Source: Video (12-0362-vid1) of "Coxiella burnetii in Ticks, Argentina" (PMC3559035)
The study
The authors collected engorged Amblyomma nymphs from wild rodents (the common yellow-toothed cavy) in Córdoba Province, Argentina, let them moult to adults, and tested the adults for rickettsiae-like bacteria. Ticks positive by hemolymph staining were processed by the shell vial technique to try to isolate intracellular bacteria in Vero cell culture at 28°C; molecular tests and electron microscopy were used to characterise what was obtained.

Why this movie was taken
It shows the appearance of a living Vero cell monolayer infected with an intracellular bacterial isolate from an Amblyomma parvum tick. It is filmed by phase-contrast inverted optical microscopy at ×400 original magnification. There is no fluorescent marker or stain, so colours report no specific molecule. Single panel: a round bright field on a black surround, which shifts position between the first and last frames. No clock, scale bar or label is visible in the supplied frames; frame interval and time after inoculation are not stated.

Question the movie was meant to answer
What do Vero cells carrying this tick-derived isolate look like when alive, and is there any visible movement inside them?

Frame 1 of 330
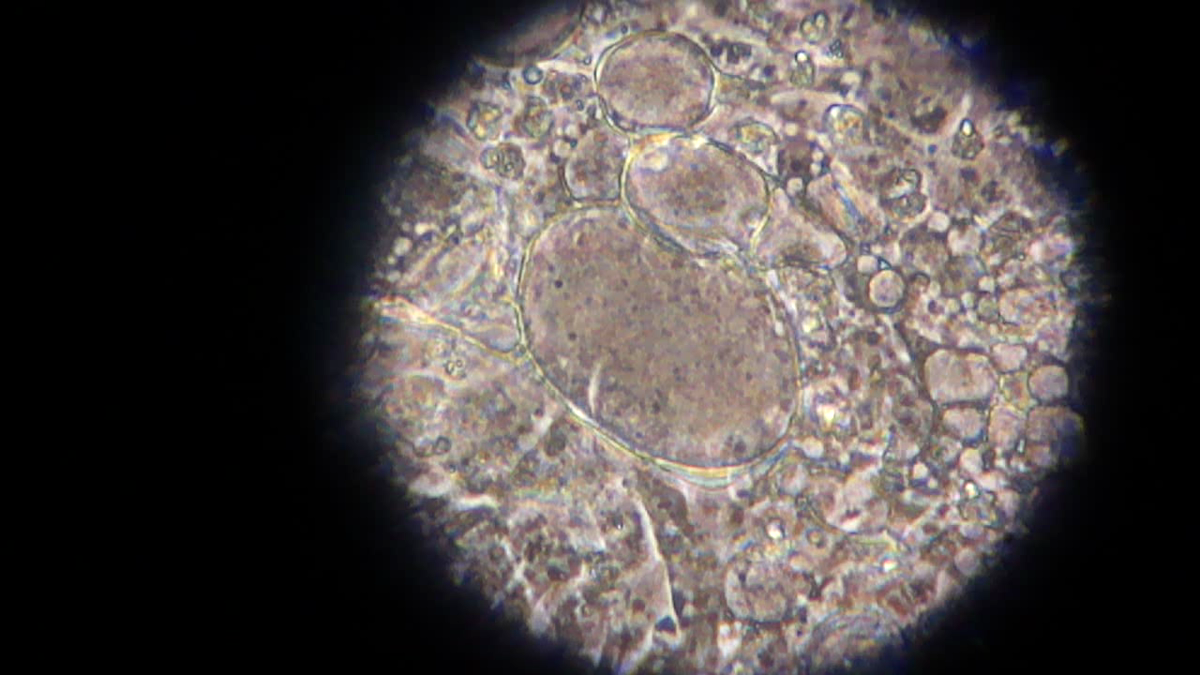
Vero cells are monkey kidney epithelial cells that normally spread into a flat, adherent sheet, and here they serve as hosts for a tick bacterium that multiplies inside cells. Where such bacteria live differs: in other work, Rickettsia grow free in the cytosol, Ehrlichia and Anaplasma form compact clusters in vacuoles, and Coxiella occupies a spacious, acidic, lysosome-derived vacuole that enlarges by fusing with other compartments. The movie asks which arrangement these living cells resemble, and whether anything moves inside.

The monolayer is already heavily altered. One host cell appears distended by an enormous oval compartment with a smooth, sharp boundary, pressed against several smaller rounded ones, while neighbouring cells hold many little vacuoles. Fine dark specks are scattered through the giant compartment, so it is not simply clear fluid; they are probably bacteria, singly or clumped, although phase contrast cannot identify them. The taut, rounded outline suggests a membrane enclosing fluid, which favours a vacuolar lifestyle and most resembles a Coxiella-type vacuole. Stress or ageing could also vacuolate Vero cells, and no uninfected control is shown. Refractile rounded bodies and debris among the cells suggest some are dying. A still frame cannot show whether the specks are free to move.

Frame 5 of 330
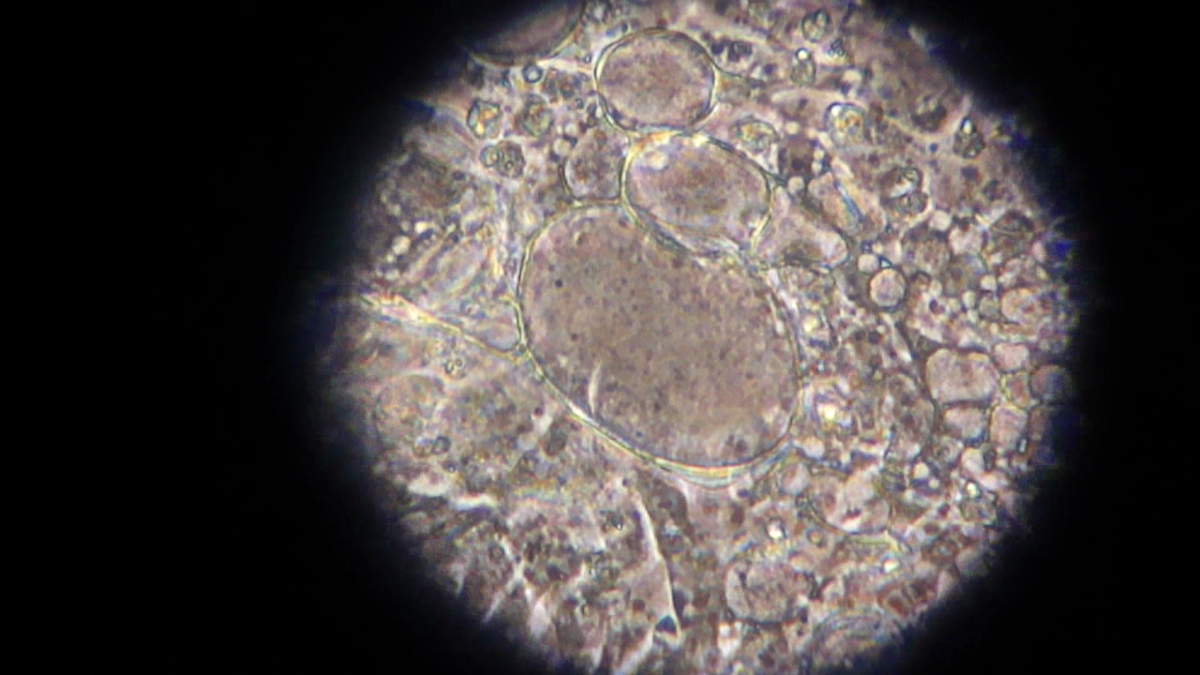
The host cells hold their architecture over these few frames. The giant compartment keeps its smooth oval outline and its contacts with the smaller rounded ones, and none of them fuses, bursts or swells. The vacuolated neighbours also stay in place; only the edge of the illuminated field shifts, so cells newly seen there have not moved in.

Inside the giant compartment, the two most distinct dark specks near its wall stay close to where they were; the lower one may have shifted by a small fraction of its own width, which is near measurement error. The fine texture inside the rounded compartments changes more than the equally well lit, granular cytoplasm around them, most clearly in the smaller neighbours of the giant one. That is an early hint that their contents are mobile, though four frame steps are too few to call it motion. In watery fluid, bacteria-sized particles jiggle by Brownian motion, but over a very short interval the displacement would be tiny, and the frame interval is not given. Vacuole fusion and growth are usually slower still, so stable boundaries neither support nor weaken the Coxiella-like reading.

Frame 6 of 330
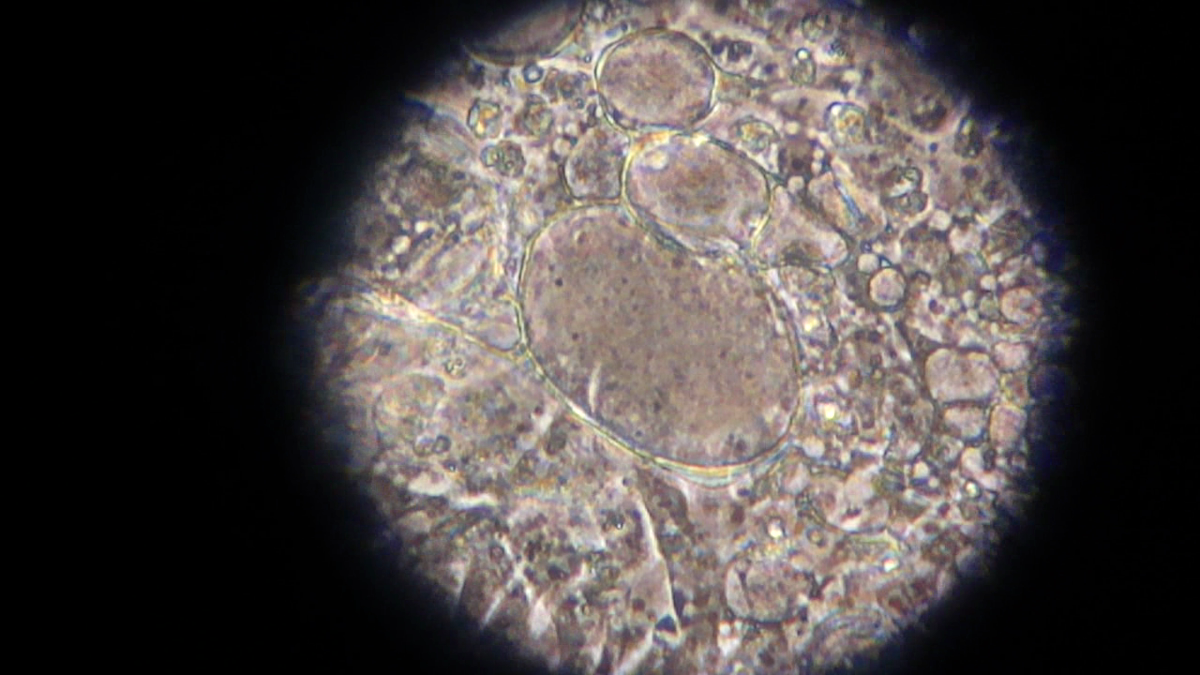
The monolayer shows no resolvable change over this single frame step. The giant compartment and the rounded ones touching it keep their outlines, and the vacuoles in neighbouring cells hold their sizes and contacts. The apparent loss of cells at one edge is only the illuminated field shifting, not detachment or lysis. The fine specks in the giant compartment differ slightly in sharpness, but one step cannot separate jiggling from image noise or small focus changes, so motion inside it remains undecided.

The neighbouring cells do add something about organisation. Several of their larger vacuoles have flattened faces where they press together, yet clear boundaries remain between them, so they are probably separate membrane-bound compartments crowding the cytoplasm, or swollen cell fragments packed together. Contact alone is evidently not causing fusion on this timescale. Whether these smaller compartments also contain bacteria, or reflect general stress in the host cells, cannot be told here.

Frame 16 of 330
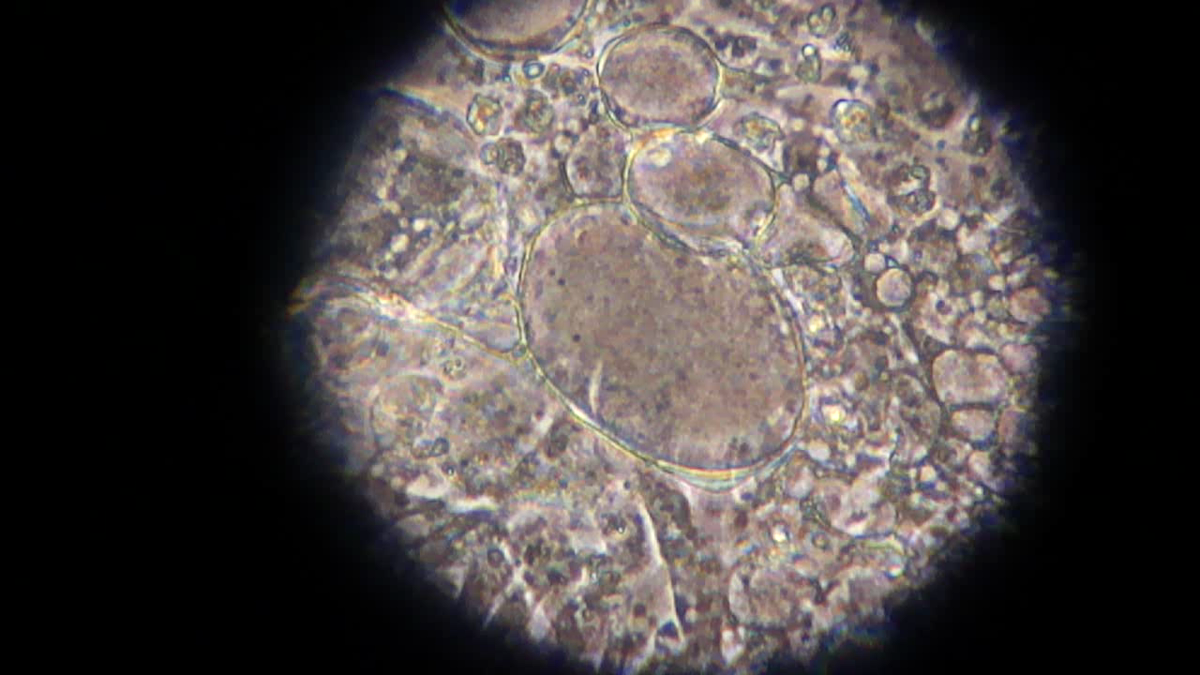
The giant compartment holds a steady volume over these ten frames, with no sign of fusion, rupture or swelling. It looks slightly wider, but neighbouring cells are displaced outward in step with it, by a little under 2% across the whole monolayer, so this is a change in image scale during refocusing rather than fluid uptake. The vacuolated neighbours and the refractile rounded bodies also keep their arrangement.

The two distinct dark specks near the giant compartment's wall hold nearly the same place relative to it; any shift is no larger than that seen for fixed cytoplasmic granules. This does not show that they are attached: a particle diffusing freely would need longer than ten frames to leave its starting place by more than a fraction of its own width, so neither tethering nor free suspension is favoured yet. The finer specks deeper inside, and the texture inside the smaller rounded compartments, rearrange more than the surrounding cytoplasm does. That would fit small particles jiggling in fluid, although none can be followed individually over so short a stretch and the focus is changing.

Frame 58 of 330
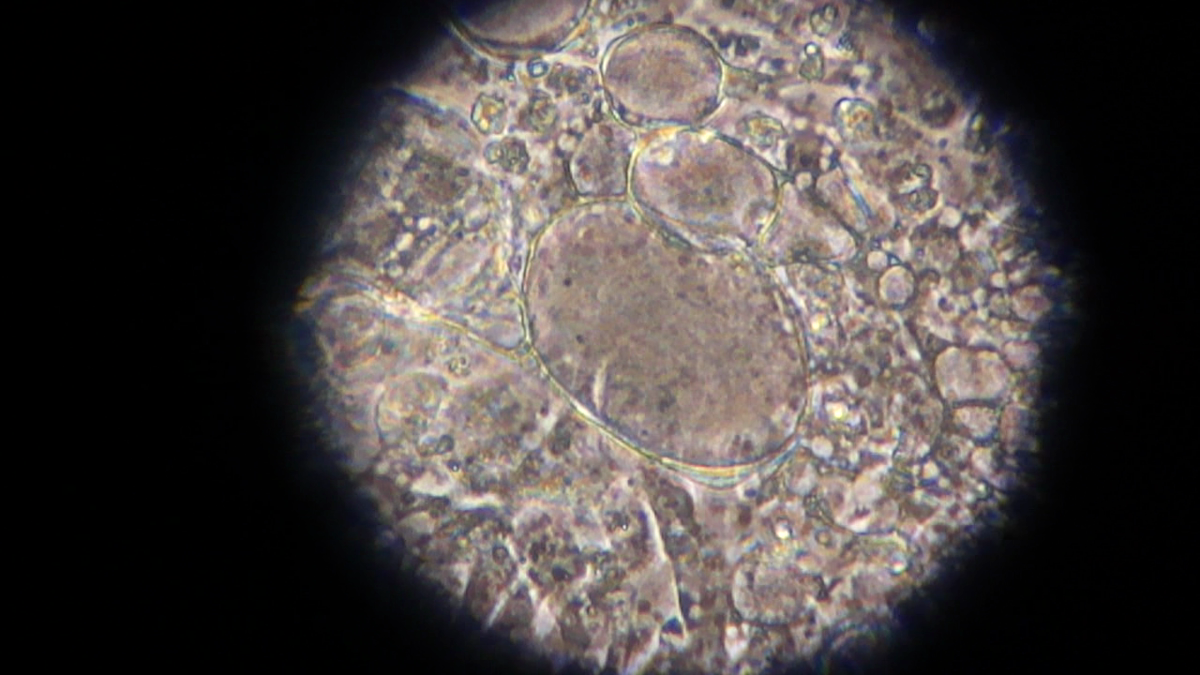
The giant compartment keeps its membrane steady while the specks inside it begin to wander. Over this longer interval the compartment and its rounded neighbours neither fuse, burst nor swell, and the flat-faced vacuoles in adjoining cells stay separate. Once the displacement and slight change of scale shared by the whole monolayer are discounted, the upper conspicuous speck has moved inward and toward the lower one by about half its own width, and the lower one has made a similar excursion and largely come back. Granules in the neighbouring cytoplasm stay put over the same frames.

That contrast argues against the specks being fixed to the membrane or lying in gelled cytoplasm, and fits particles suspended in fluid. The fine texture inside the smaller rounded compartments also keeps rearranging while their walls are still, so their contents are probably mobile too.

A faint, ring-like disc is drifting steadily past the far side of the giant compartment toward the small isolated round vacuole. It passes over sharp cell detail without disturbing it, so it is probably an out-of-focus object floating in the medium, such as a detached cell or debris, and not part of the monolayer.

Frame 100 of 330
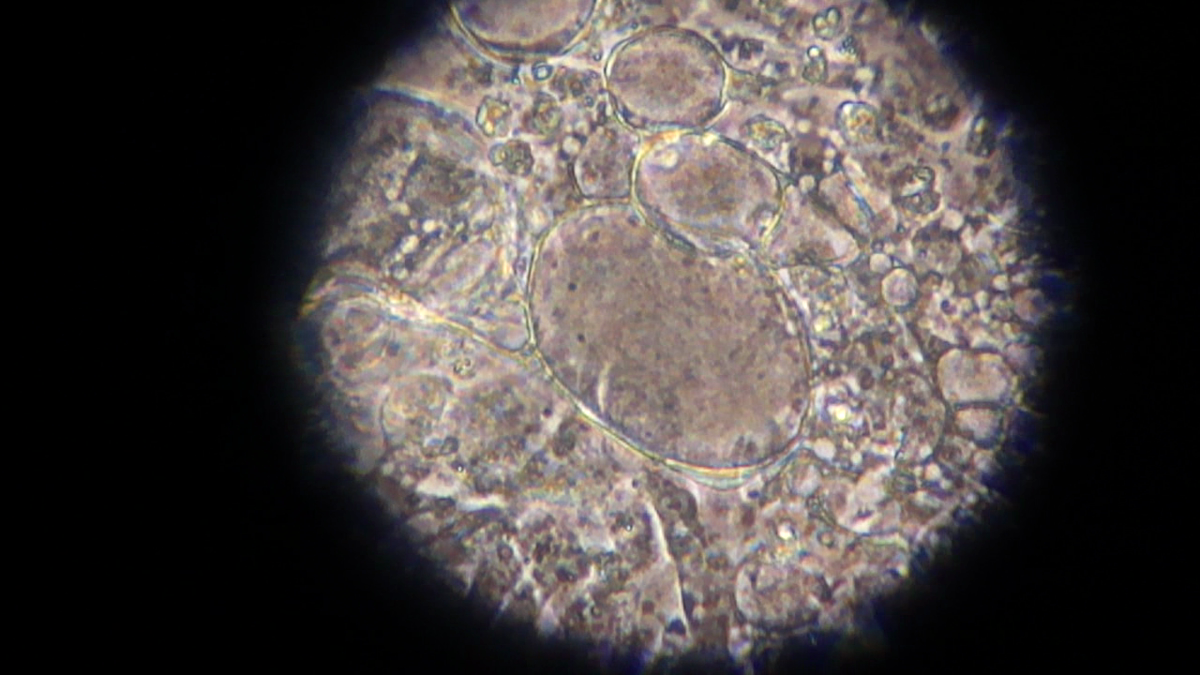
The infected cells still hold their vacuolar organisation: the giant compartment and its rounded neighbours do not fuse, burst or swell, and the flat-faced vacuoles in the adjoining cell stay separated. The small displacement is shared by the whole monolayer.

The vacuolated cytoplasm beside the giant compartment is also quiet, with no vesicle visibly changing neighbours. In healthy cells, motor-driven organelles can travel about a micrometre per second along microtubules. Their absence here could reflect crowding, slower transport at low temperature or failing cells, but the interval may simply be too short.

Inside the giant compartment, by contrast, the two conspicuous specks draw closer together, by a little over half a speck's width. The lower one moves toward the upper one and toward the side wall, while the wall and the cytoplasmic granules do not follow. Two particles shifting relative to each other cannot be explained by drift of the whole field, so at least these contents are mobile. The finer specks and the texture in the neighbouring rounded compartments keep changing as well, which jiggling in fluid would produce.

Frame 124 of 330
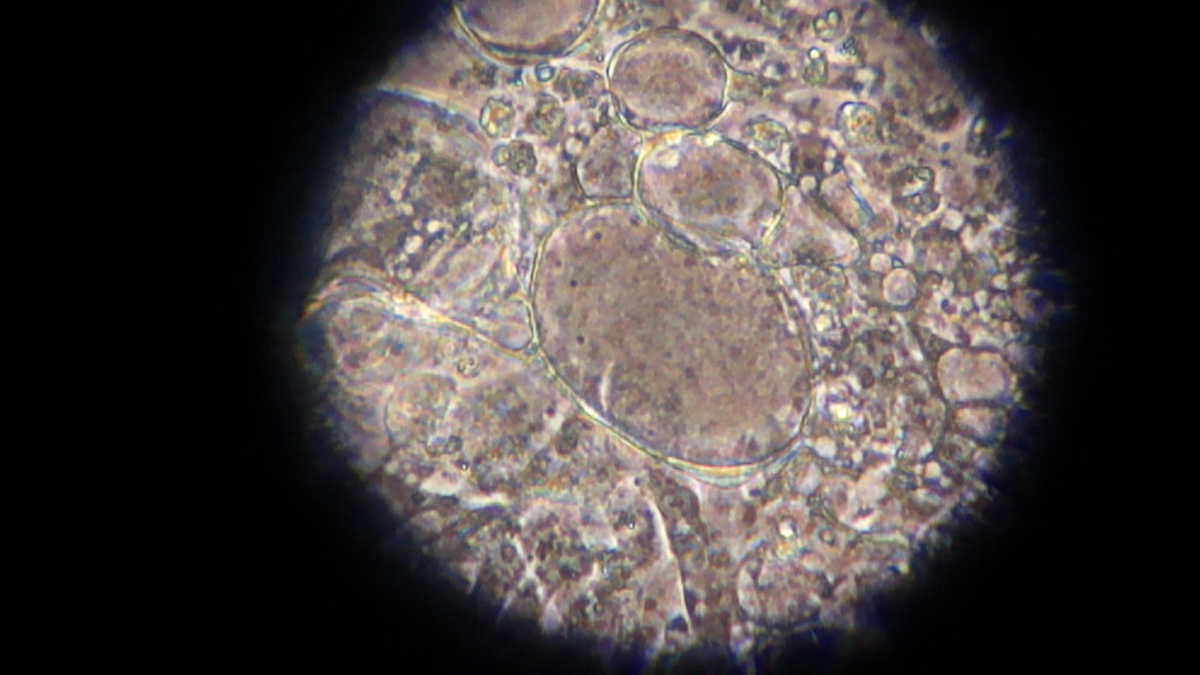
The infected monolayer shows no resolvable reorganisation over this interval, yet the two conspicuous specks in the giant compartment keep wandering. The compartment keeps its boundary and contacts with the smaller vacuoles, and the slight displacement involves the surrounding cells too.

The neighbouring host cell gives a useful comparison. Its dark cytoplasmic granules keep their arrangement throughout, as expected if they sit in crowded or gelled cytoplasm, or if the cell is too damaged to drive transport. The two specks do not behave this way: after drawing together earlier they now separate again, each moving by more than half its own width and in different directions. That reversal looks like random motion of particles suspended in fluid, not a shared current. A bright curved streak near that wall persists unmoved; it is probably a membrane fold or overlying cell edge, so not everything seen within the outline need be in the lumen.

The fine specks again vary in pattern without paths that can be followed by eye, but their texture changes fastest inside the smaller rounded compartments and little in granular cytoplasm, as a population of mobile particles would produce.

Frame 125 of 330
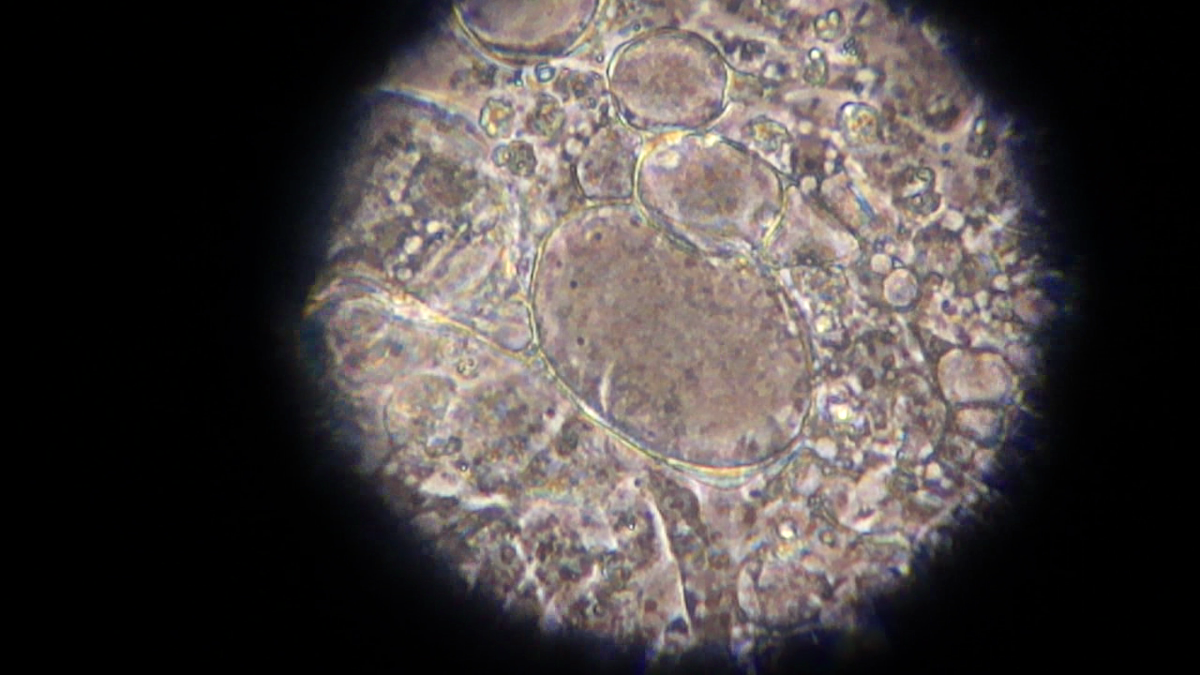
The host cells do not visibly change over this single frame step. The giant compartment, its rounded neighbours and the cluster of small vacuoles beside it keep their sizes and contacts. The cell material that seems to appear at the field margin was already there and is only better lit.

The small vacuoles do hint at the forces shaping them. One with free space around it is nearly spherical, while a larger one pressed among neighbours has flattened sides. That is what fluid-filled, membrane-bound compartments under tension would do, and it fits swelling by fluid uptake, although infection and general cell stress could both cause this.

Inside the giant compartment, the specks look crisper, but so does detail in the surrounding cells, so this is image sharpness rather than bacterial movement. The two conspicuous specks near the wall have not measurably moved; a diffusing particle would not be expected to do so in one step, so this adds nothing for or against their mobility.

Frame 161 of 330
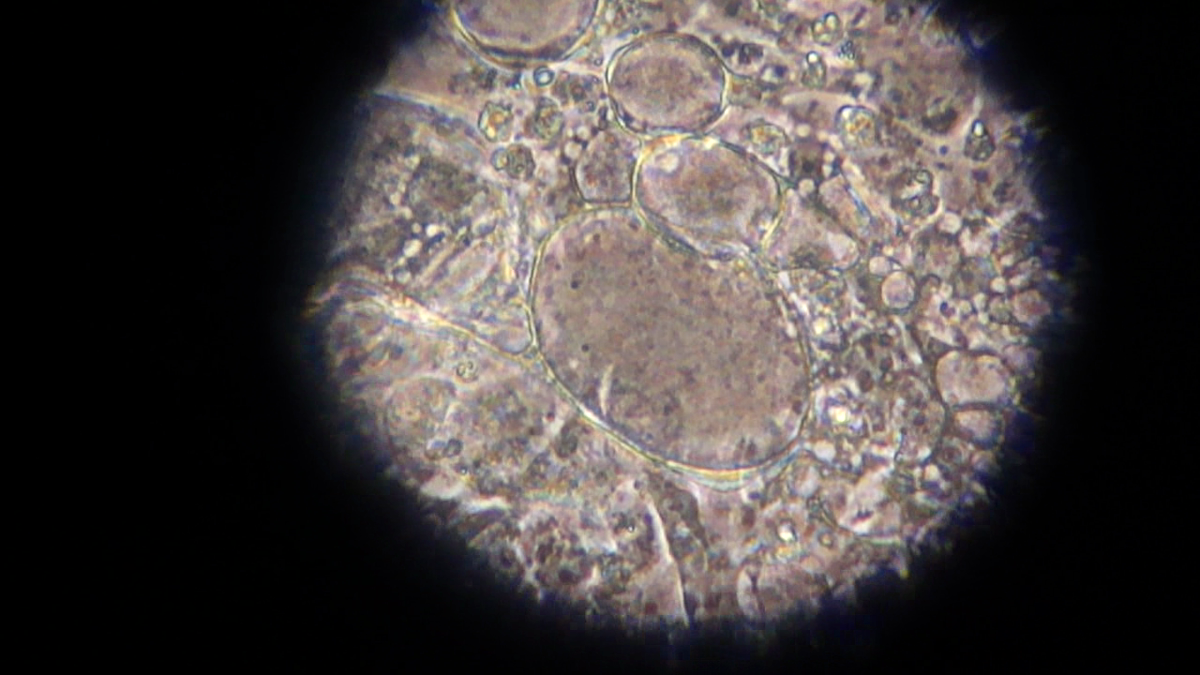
The giant compartment's contents now shift more than in any earlier interval: the two conspicuous specks move relative to both the wall and each other. The lower one drifts inward and away from the upper, which moves a little the other way, so the gap between them widens by about the width of one speck, while the wall, the curved streak and the neighbouring cell's granules keep their arrangement. A shared displacement or simple refocusing would not separate the pair this way.

This fits particles suspended in fluid, and the uncoordinated directions favour Brownian jiggling over a current carrying both; nothing suggests self-propulsion. Without a scale bar the distance cannot be given in micrometres. Fine texture also keeps rearranging inside the smaller rounded compartments, right up to well inside their still walls, so mobile contents are not peculiar to the giant one. Whether the specks are bacteria or cell debris remains unproven, but mobile particles in spacious, stable vacuoles fit the Coxiella-like arrangement better than before. The host cells otherwise do not reorganise.

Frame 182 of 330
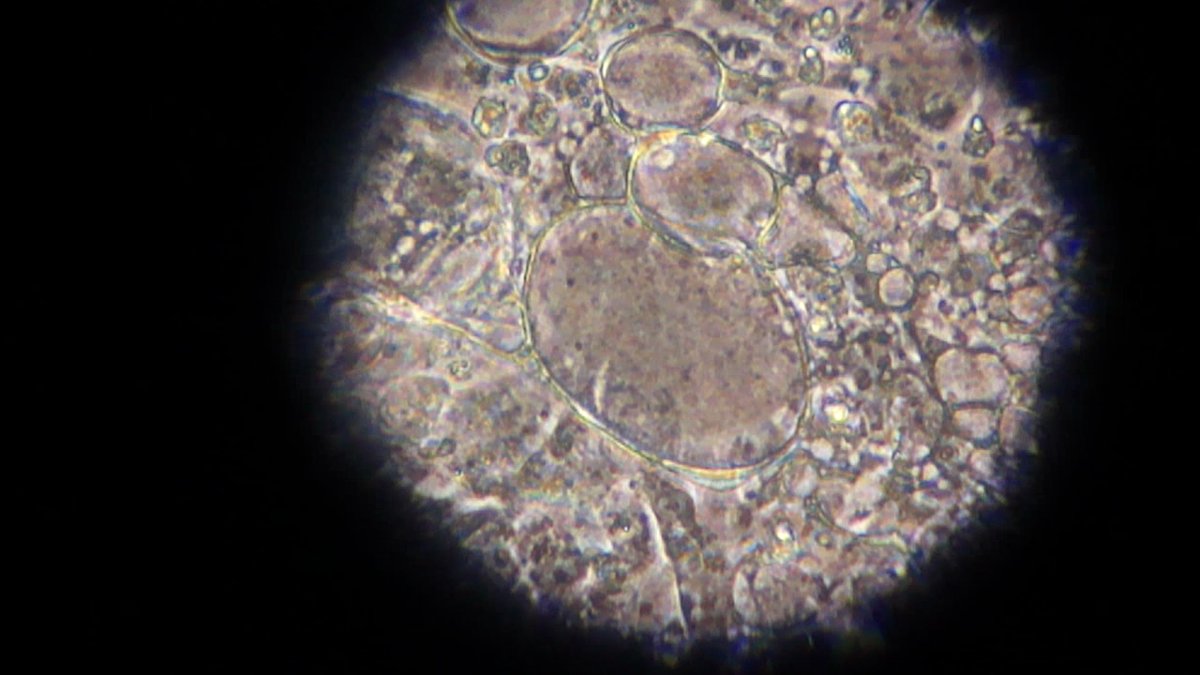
The giant compartment's contents still look like particles suspended in fluid, but this interval adds only modest support. The two conspicuous specks near its wall stay in about the same region and the gap between them does not clearly widen further, so the earlier inward drift of the lower one has not continued as a steady stream. Random jiggling fits that better than a sustained current or directed swimming. Both specks also look fainter while the compartment's wall and the neighbouring cells remain well defined; they may have moved slightly in depth, although a small focus change could do the same. The finer specks change pattern again without traceable paths.

The host cells hold their structure: the large compartments neither fuse nor swell, and the flat-faced vacuoles stay separated by intact boundaries. Another compartment beside them is revealed by the shifting illumination, not newly formed. Mobile contents inside stable membranes remain compatible with a Coxiella-like vacuole, but do not identify the bacterium.

